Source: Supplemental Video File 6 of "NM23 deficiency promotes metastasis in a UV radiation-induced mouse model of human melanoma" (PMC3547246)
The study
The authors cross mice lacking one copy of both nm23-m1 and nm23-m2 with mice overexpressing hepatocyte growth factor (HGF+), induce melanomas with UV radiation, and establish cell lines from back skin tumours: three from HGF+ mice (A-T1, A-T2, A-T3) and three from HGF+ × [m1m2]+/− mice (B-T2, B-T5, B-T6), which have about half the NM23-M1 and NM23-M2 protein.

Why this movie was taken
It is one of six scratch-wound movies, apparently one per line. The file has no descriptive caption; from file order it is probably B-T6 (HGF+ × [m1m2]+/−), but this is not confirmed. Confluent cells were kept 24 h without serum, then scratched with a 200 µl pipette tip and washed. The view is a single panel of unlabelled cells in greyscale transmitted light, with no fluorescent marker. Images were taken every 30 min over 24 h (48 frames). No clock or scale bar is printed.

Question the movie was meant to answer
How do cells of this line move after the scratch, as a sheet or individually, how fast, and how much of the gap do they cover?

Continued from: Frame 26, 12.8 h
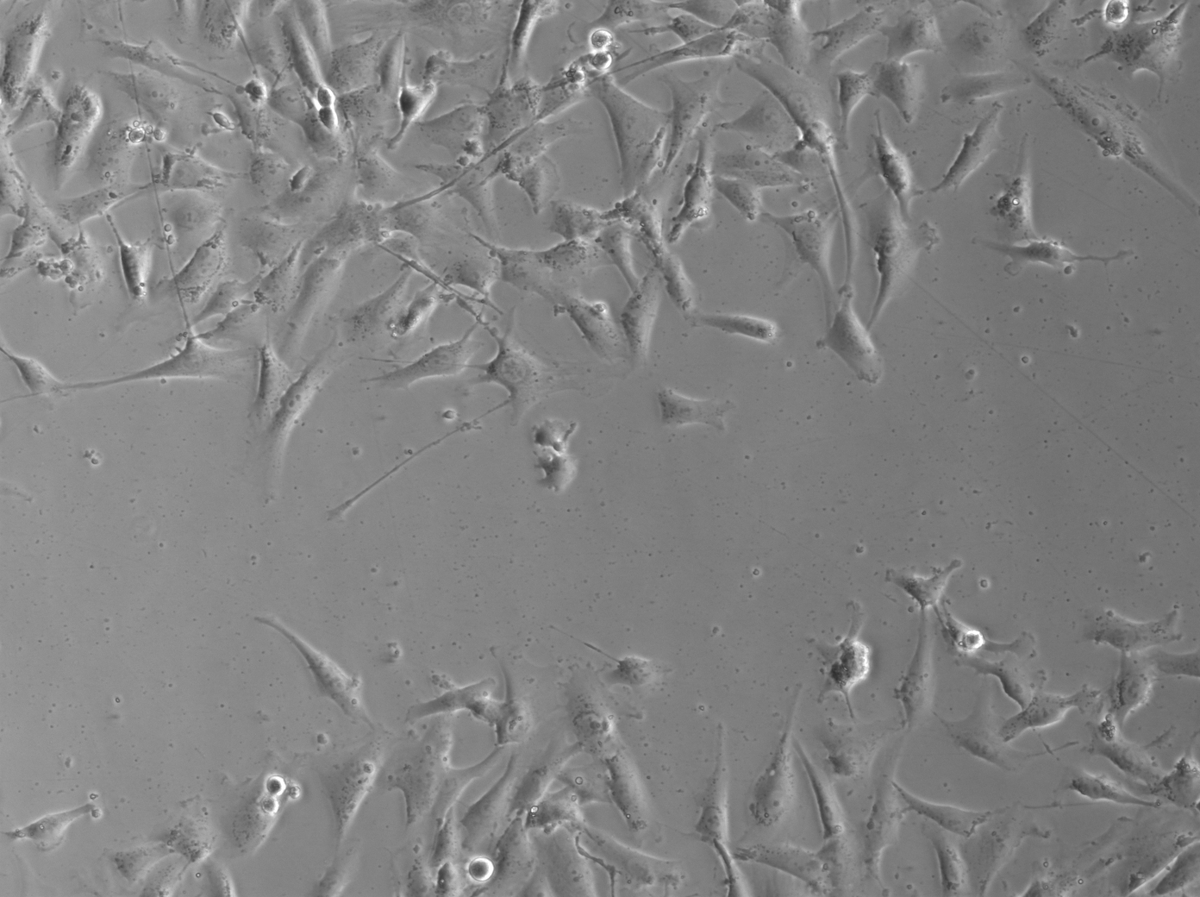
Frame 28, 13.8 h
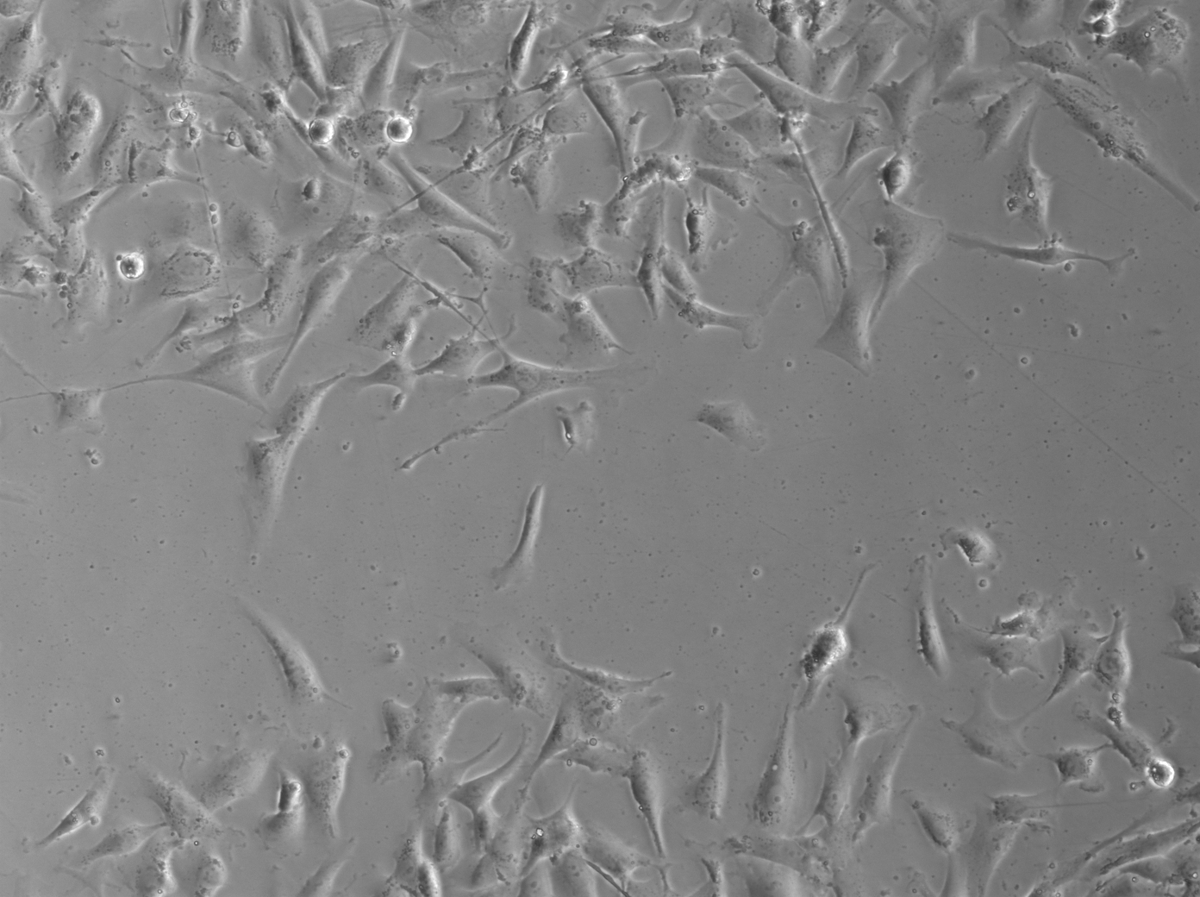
The melanoma cell that divided in the gap has quickly put its daughters back to migrating. By 13.3 h they had moved apart, still joined by a thin strand, probably the cytokinetic bridge. Now the leading daughter is a slender spindle nearing the opposite margin's front, while its sister stays beside the tailed cell, so division here spread cells deeper.

The tailed cell finally pulled in its beaded process: the tip held through 13.3 h, then moved back toward the body while a broad lamella grew on the body's opposite side. This supports a trailing fibre resisting tension until its adhesion gave way. Two neighbouring edge spindles advanced as a touching pair, so contact does not always turn these cells back.

At the opposite margin, the compact body has extended a long process into the gap, so it is almost certainly alive, and the leading cell has broken free. Three cells in the main layer rounded up, possibly entering mitosis. Apart from that near-bridge, the gap remains open.

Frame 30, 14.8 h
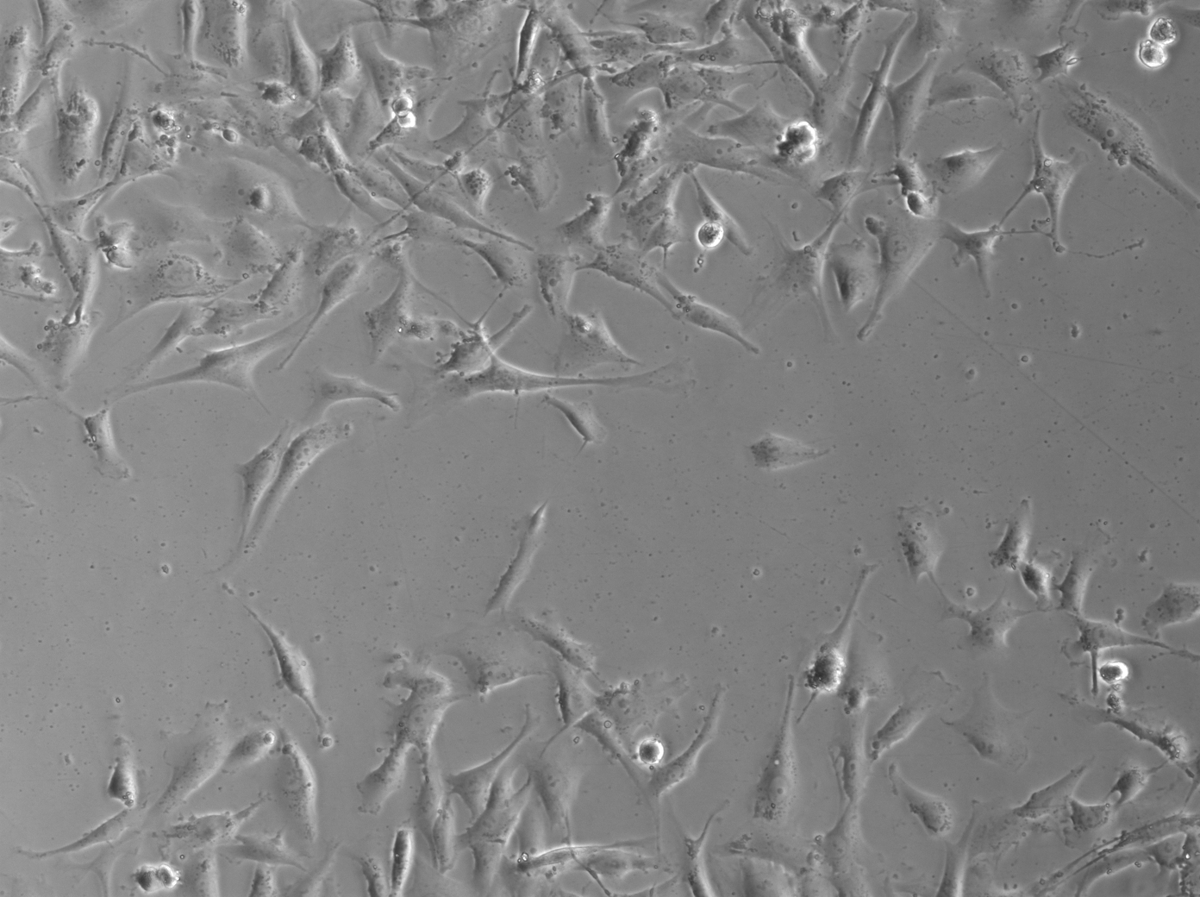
The melanoma cells are narrowing the gap at a few points, through lone cells rather than a joined front. The leading daughter crept closer to the opposite margin, where a spindle has moved up to meet it, while its sister respread into a spindle beside the tailed cell. The touching pair has pulled free of the layer, and its tip almost reaches the leading opposite cell. The tailed cell fully absorbed its beaded process but stretched its other arm along the margin, so release changed its polarity without giving depth.

At the sparse end, a spindle with a fan-shaped tip reversed: its body withdrew toward a neighbour, leaving the former leading arm as a beaded fibre, probably because adhesion persisted after protrusion stopped. Across from it, a spindle advanced steadily, whereas the former compact body did not follow its long process.

Of the three rounded cells, two yielded apparent daughter pairs; the third is unresolved. Another main-layer cell and one at the opposite margin rounded by 14.3 h and are now pairs, so division keeps supplying cells.

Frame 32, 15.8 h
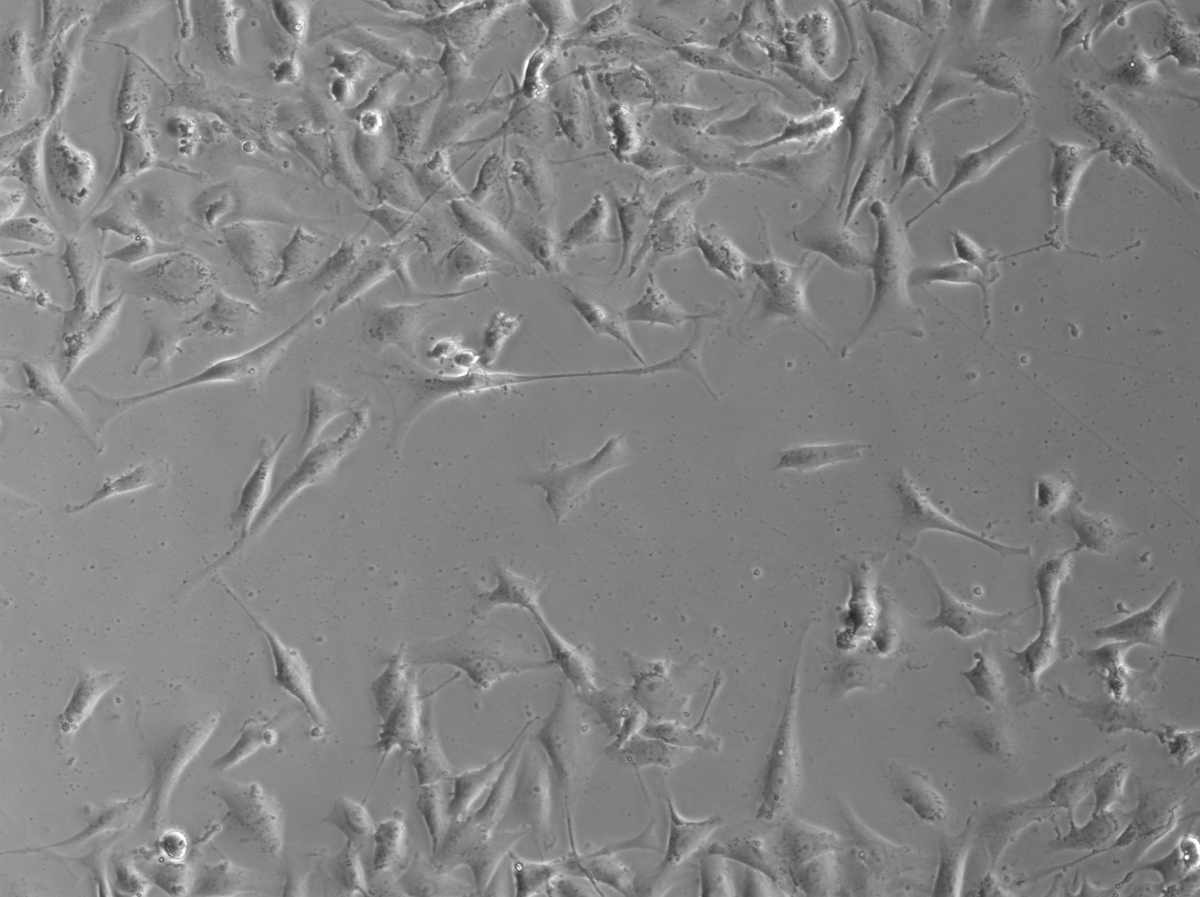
The melanoma cells are still crossing the gap singly, but reversals are cancelling some of the gain. The leading daughter gave up its approach to the opposite margin, shortened by 15.3 h and turned back toward its sister. They were two clearly separate bodies at 15.3 h and now form one waisted outline about as large as both together. Contact or overlap is possible, and so is refusion through a persisting cytokinetic bridge.

At the opposite margin, the former compact body finally moved up its long process while the tip roughly held, so the earlier lack of following was a delay: protrusion and adhesion came first, body translocation later. The touching pair's process has meanwhile slid alongside the tip of the leading opposite cell, making contact across the gap. A round cell at the opposite margin became a pair by 15.3 h and is respreading.

The tailed cell's arm is longer, thinner and forked at its tip, its body nearly stationary between opposing attachments. The neighbour against it rounded, then became bright lobes and a granular piece, suggesting blebbing or death, though division is not excluded. Most of the gap remains open.

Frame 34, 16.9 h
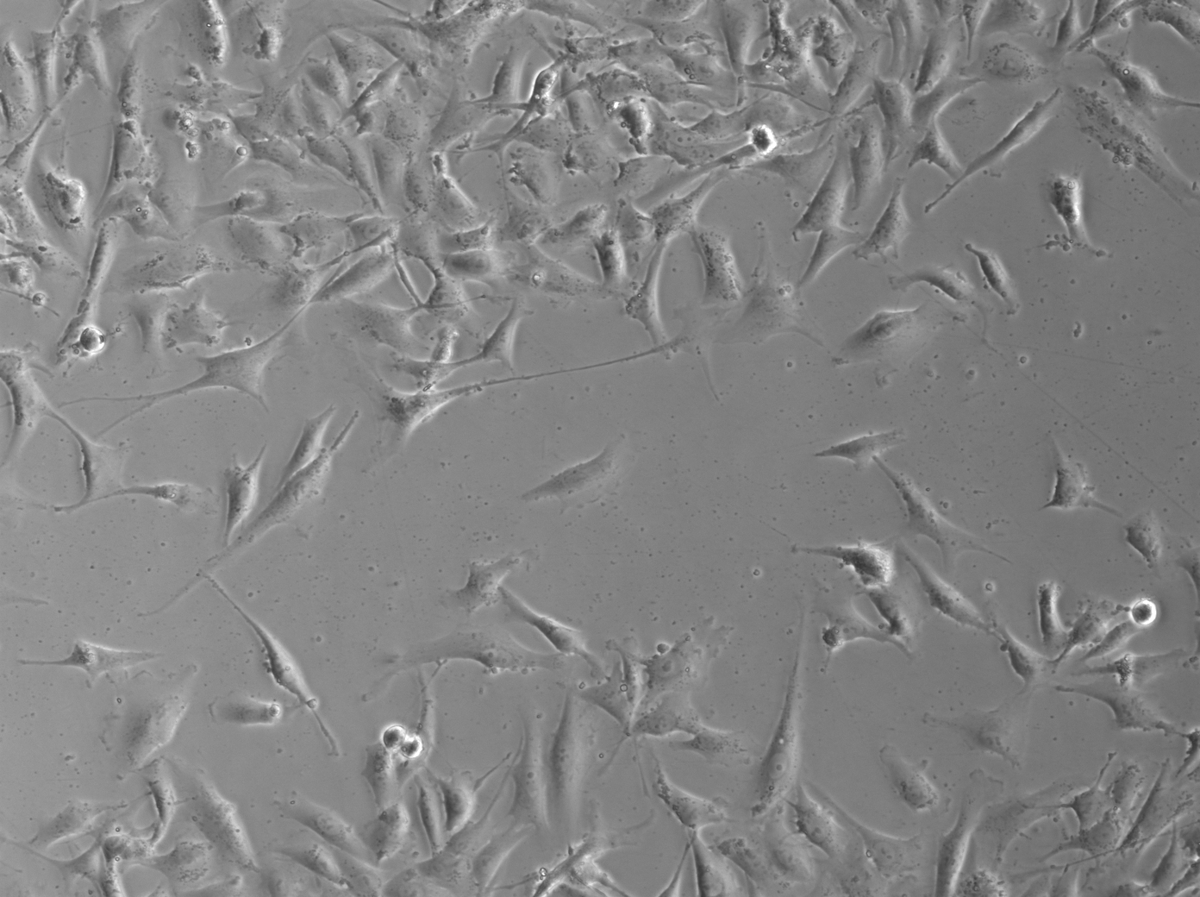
The melanoma cells now touch across the gap by single processes. The process of the pair that left the main layer has run on past the tip of the leading opposite cell, which stays pressed against its flank; the opposite cell's tail also lengthened while its body barely moved. Elsewhere, a lone cell in the gap touched another opposing spindle. Near the sparse end, a broad edge cell shortened by 16.3 h, released its rear and now spreads ahead of the layer. Its neighbour absorbed its beaded fibre and became compact, suggesting the old adhesion failed.

The tailed cell grew a lamella into the gap opposite its thinning arm. The lobes beside it lost their brightness and spread into what look like two cells, so death now seems less likely than division. At the opposite margin, a cell rounded by 16.3 h and is now a pair; others have rounded up, fate unresolved.

The reunited sisters are one smooth spindle without a visible boundary, still about the size of the two together. Since they were separate until 15.3 h, refusion after incomplete cytokinesis is now the likelier reading, but no paired nuclei are resolved, so close overlap remains possible. Most of the gap remains open.

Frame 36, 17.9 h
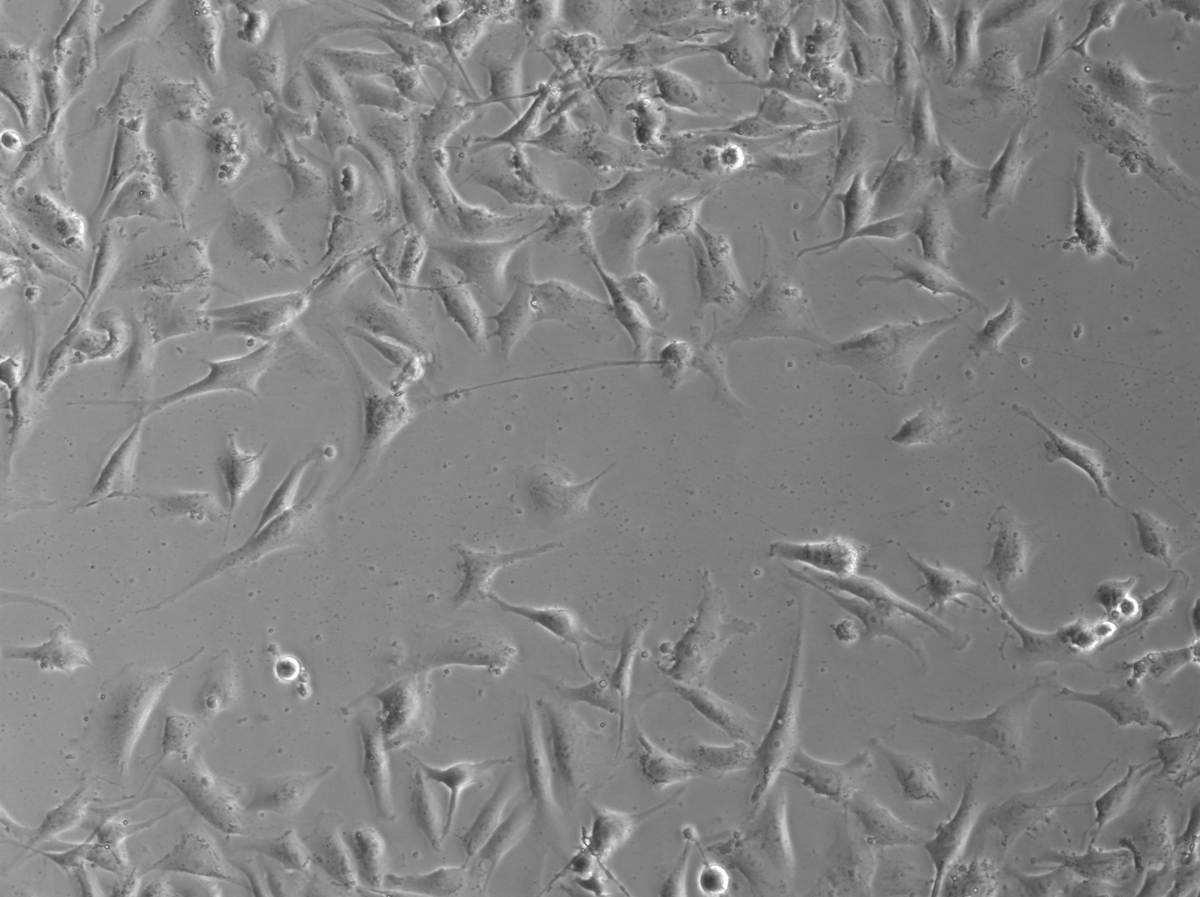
The melanoma cells' contacts across the gap did not last. Where the pair from the main layer met the leading opposite cell, the contact held from about 15.8 to 17.4 h with that cell still a spindle; it then pulled in its processes and is now round with small fragments beside it. Mitotic rounding is likely, while contact-triggered collapse fits less well after so long a contact; death remains possible. The pair's process kept its reach, while its rear shortened and left a piece of tail behind, which suggests adhesion outlasted the trailing fibre. At the other bridge, the lone cell and opposing spindle separated by 17.4 h, the latter apparently withdrawing toward its margin, which fits contact inhibition of locomotion.

The isolated smooth spindle shortened and grew a broad lamella at one end, leaving a narrow tail at the other, so it repolarised with little travel. The tailed cell enlarged its lamella while its long arm stayed anchored.

At the opposite margin, the recent daughter pair is respreading, while a cluster of bright round bodies has formed elsewhere, fate unresolved. Most of the gap remains open.

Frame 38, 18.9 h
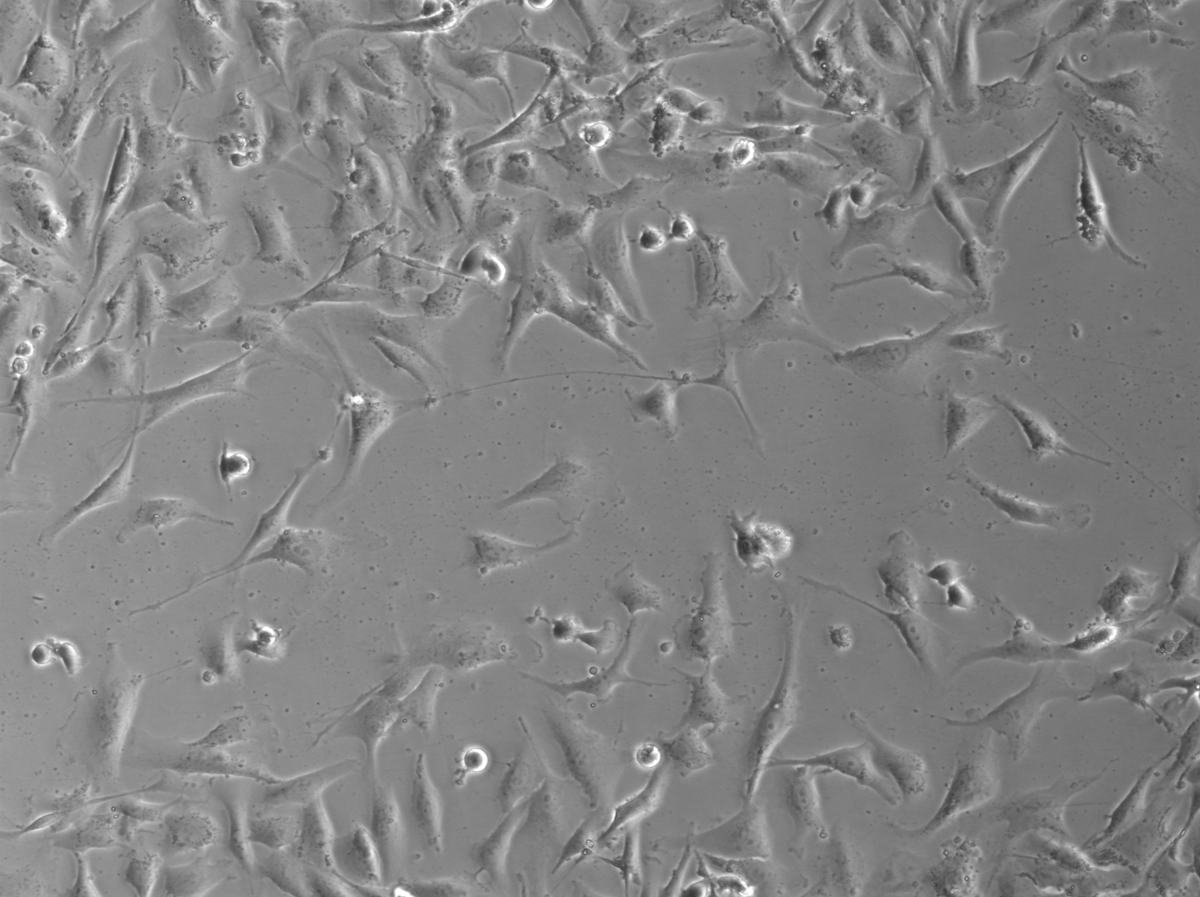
The melanoma cells are dividing in a burst across the whole field, pausing migration where gap cells take part. At least six spread cells, three in the main layer and three along the opposite margin, rounded by 18.4 h and are now pairs. Such rapid rounding fits adhesion loss with a tense cortex, then cytokinesis; in other cells, CDK1–cyclin B1 triggers this focal-adhesion disassembly (PMC9106588). The timing may be partial cell-cycle synchrony after serum starvation, but that is a guess. Three more cells have rounded, one a gap spindle that left a thin remnant; their fate is unresolved.

The leading opposite cell that rounded earlier became two uneven lobes by 18.4 h and is now a small, flattening body with a bright knob on it. Division with blebbing is plausible, but I cannot assign two daughters and death is not excluded.

The isolated smooth spindle reversed its poles, withdrawing its old tail and trailing a new one behind a broad lamella, with little travel. The tailed cell's arm thinned further under probable tension, while a cell at its far end spread into the gap. A ruffled, granular opposite-margin cell, the former compact body, moved ahead, but most of the gap remains open.

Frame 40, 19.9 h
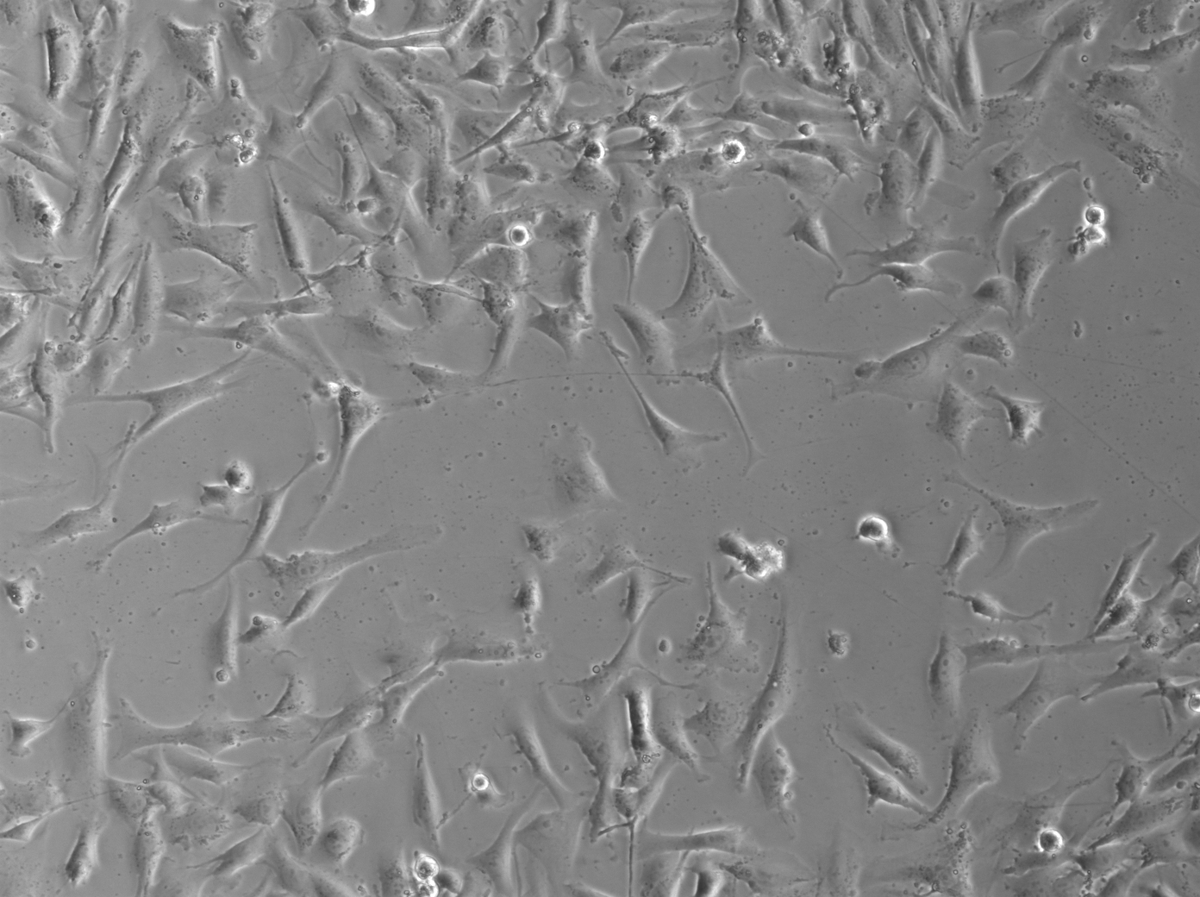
The melanoma cells are coming out of their burst of mitoses and going straight back to crawling. The daughters in the main margin and along the opposite front had flattened by 19.4 h and are now spindles or pointed cells. One opposite-margin pair has moved well apart. The gap spindle that had rounded became two bright cells by 19.4 h, and one is already re-adhering, so it was dividing. Integrin adhesion and actin spreading probably resume within about half an hour of cytokinesis. At the sparse end, a granular spindle rounded and is now two lobes with fragments, so division or death is possible. The lumpy cell flattened by 19.4 h and is spreading a lamella, so it is alive; a spindle lying against it may be its sister or a neighbour. Beside the former compact body's granular clump, a smooth sphere appeared at 19.4 h and is now lobed, probably a mitotic cell carrying the clump.

The isolated smooth spindle was met by a neighbour's process at 19.4 h. The process then withdrew, and the spindle flattened broadly, losing its tail, which fits contact-triggered repolarisation. The cell near the far end of the tailed cell's arm advanced as a spindle with a long trailing tail, while the arm stayed stretched. The central gap remains open.

